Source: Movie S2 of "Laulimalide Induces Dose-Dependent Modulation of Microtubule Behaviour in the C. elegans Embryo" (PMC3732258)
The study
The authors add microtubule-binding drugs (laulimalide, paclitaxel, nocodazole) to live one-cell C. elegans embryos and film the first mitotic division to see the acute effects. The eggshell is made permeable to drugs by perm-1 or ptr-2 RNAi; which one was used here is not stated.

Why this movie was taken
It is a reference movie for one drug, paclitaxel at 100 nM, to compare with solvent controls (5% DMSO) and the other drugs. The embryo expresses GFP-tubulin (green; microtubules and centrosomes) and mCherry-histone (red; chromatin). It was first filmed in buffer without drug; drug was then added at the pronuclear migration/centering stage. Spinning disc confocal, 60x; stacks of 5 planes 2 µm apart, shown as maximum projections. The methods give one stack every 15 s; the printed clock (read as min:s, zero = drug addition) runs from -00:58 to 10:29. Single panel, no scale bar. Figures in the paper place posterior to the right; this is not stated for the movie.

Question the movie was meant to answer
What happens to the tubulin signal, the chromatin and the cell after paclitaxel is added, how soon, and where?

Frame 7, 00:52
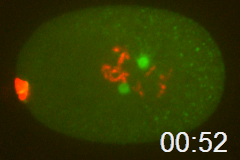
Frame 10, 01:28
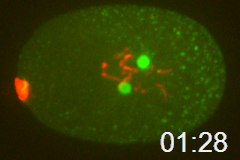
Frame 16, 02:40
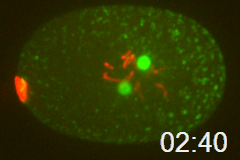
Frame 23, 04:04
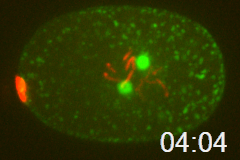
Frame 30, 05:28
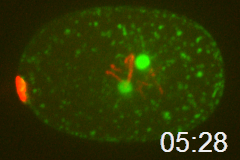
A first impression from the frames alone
A stabilising drug gives a no-spindle, weak-aster phenotype while tubulin assembles elsewhere. Seen: non-centrosomal tubulin puncta are present by 00:52. Both centrosomes stay compact and rich in tubulin, yet only short or isolated astral fibres resolve and no fibres fill the gap between them up to 10:29. Known: paclitaxel favours microtubule assembly, so thicker asters would be the simple expectation, and the companion 1 µM movie has large asters. Inference: at 100 nM, dispersed assemblies may outcompete centrosomes for soluble tubulin or nucleators. The centrosomes would then hold concentrated tubulin but send out few long microtubules, so a stabiliser would partly mimic a depolymeriser.

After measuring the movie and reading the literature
No spindle in paclitaxel; no sign of competition
In the one worm egg filmed with 100 nM paclitaxel no spindle could be detected, but the glow of tubulin around both centrosomes rose along with the scattered tubulin spots, which gives no support to the idea that the spots starve the centrosomes.

The first reader saw a paradox: a stabilising drug that leaves compact centrosomes, thin asters and no spindle while tubulin gathers elsewhere, as if scattered assemblies had starved the centrosomes. The decisive tests, comets, gamma-tubulin staining and blocking ectopic nucleation, cannot be run on this movie. Fibre number and length were not measured, and this is one embryo.

What is seen. No bridge between the centrosomes rises above the overlap of their outward glows in 0 of 19 sampled frames, against 7 of 7 post-addition frames in the solvent movie. The control poles are further apart, so a weak bridge could be missed here. Centrosomes stay compact. Puncta are visible at 00:52, although the detector cannot separate that frame from its pre-drug false positives; by 01:28 it counts 46, of which 41 are posterior, and by 03:52, 89.

Thin asters are an impression by eye, and fibres do look shorter after drug. A loss at drug addition is not demonstrated: the polar body dims about as much as the cytoplasm, and once scaled to it the centrosomal glow is roughly unchanged, about 10% lower at the lower centrosome if frame 1 is the reference. From frame 7 to 43 cytoplasmic signal halves while puncta and the glow at both centrosomes increase. Simple competition predicts the opposite. This evidence is limited: light spreads from growing centrosomes, frame-to-frame changes correlate at the upper centrosome (0.71) but not clearly at the lower (0.23, p=0.18), and the lower core dims late. After frame 43 everything falls, including the polar body.

It is not a clear copy of depolymerisation: nocodazole and low laulimalide bring centrosomes together without puncta. At 1 µM, ectopic bundles coexist with very large asters.

The paper reports aggregates, no proper spindle and arrest at 100 nM. Fig 5B appears to show this embryo. The 2 other live 100 nM embryos, in Figs 1 and 2A, have chromosomes between two poles with radial fibres, and the fixed one in Fig S1 has dense asters. Thin asters are therefore not shared by the paper's other examples, though a fixed wild-type embryo is not a matched comparison.

The likeliest account is an intermediate-dose paclitaxel arrest in a strongly affected embryo. That is inference. The nearest printed sequestration idea concerns taxol crystals. Little is new beyond a one-embryo time course.

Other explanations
1) Puncta outcompete centrosomes for tubulin or nucleators. FOR: puncta precede the failed spindle; cytoplasm is depleted; lower core dims late. AGAINST: foci mass and halo rise together over frames 7-43 (Spearman 0.88 upper, 0.76 lower); frame-to-frame changes 0.71 upper but only 0.23, p=0.18, lower, so the lower centrosome shows no short-term link; shared display fluctuation can create such correlations. At 1 µM, ectopic bundles coexist with large asters. The direct tests (comets, gamma-tubulin, blocking ectopic nucleation) cannot be run here. About 12%.
2) Thin asters are mostly display, depth and resolution. FOR: drop at drug addition also hits the polar body; frame 6 defocused; frame 44 dim; denser fibres in figure images of other embryos. AGAINST: does not explain arrest. About 18% as the main cause of the aster impression.
3) Net depolymerisation as in nocodazole. FOR: compact centrosomes, fibres look shorter. AGAINST: no centrosome approach; puncta form. About 4%.
4) Tubulin-coated taxol crystals (PMC2194920). FOR: paper calls foci non-dynamic. AGAINST: low dose in DMSO; not tested. About 2%.

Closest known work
Nearest opened: PMC3732258 (source), same puncta, no proper spindle and arrest; not stated: thin asters in this embryo, and the joint rise of halo and foci measured here. PMC2194920 (opened, passages): taxol crystals bind free tubulin and are argued to disfavour assembly; same sequestration idea, but crystals, not centrosome competition. PMC4015978 (not opened, abstract opening only): stabilisers suppress dynamics and at slightly higher doses give multiple asters. PMC3173474 and PMC5980161 (opened with taxol/paclitaxel terms, no match). Left as new: only a display-scaled, one-embryo time course.

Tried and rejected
Raw midpoint/cytoplasm ratio (1.13 to 2.5) as gap filling: rejected, halo overlap predicts more. Green drop at drug addition as tubulin loss: not usable, polar body falls similarly. Angular streak z as proof of fibres: rejected, nocodazole scores 10-13; I withdraw it from the argument. Detector count at frame 7 as puncta onset: rejected, pre-drug frames give 10-14. Searches on taxol competition with centrosomes found no direct match.

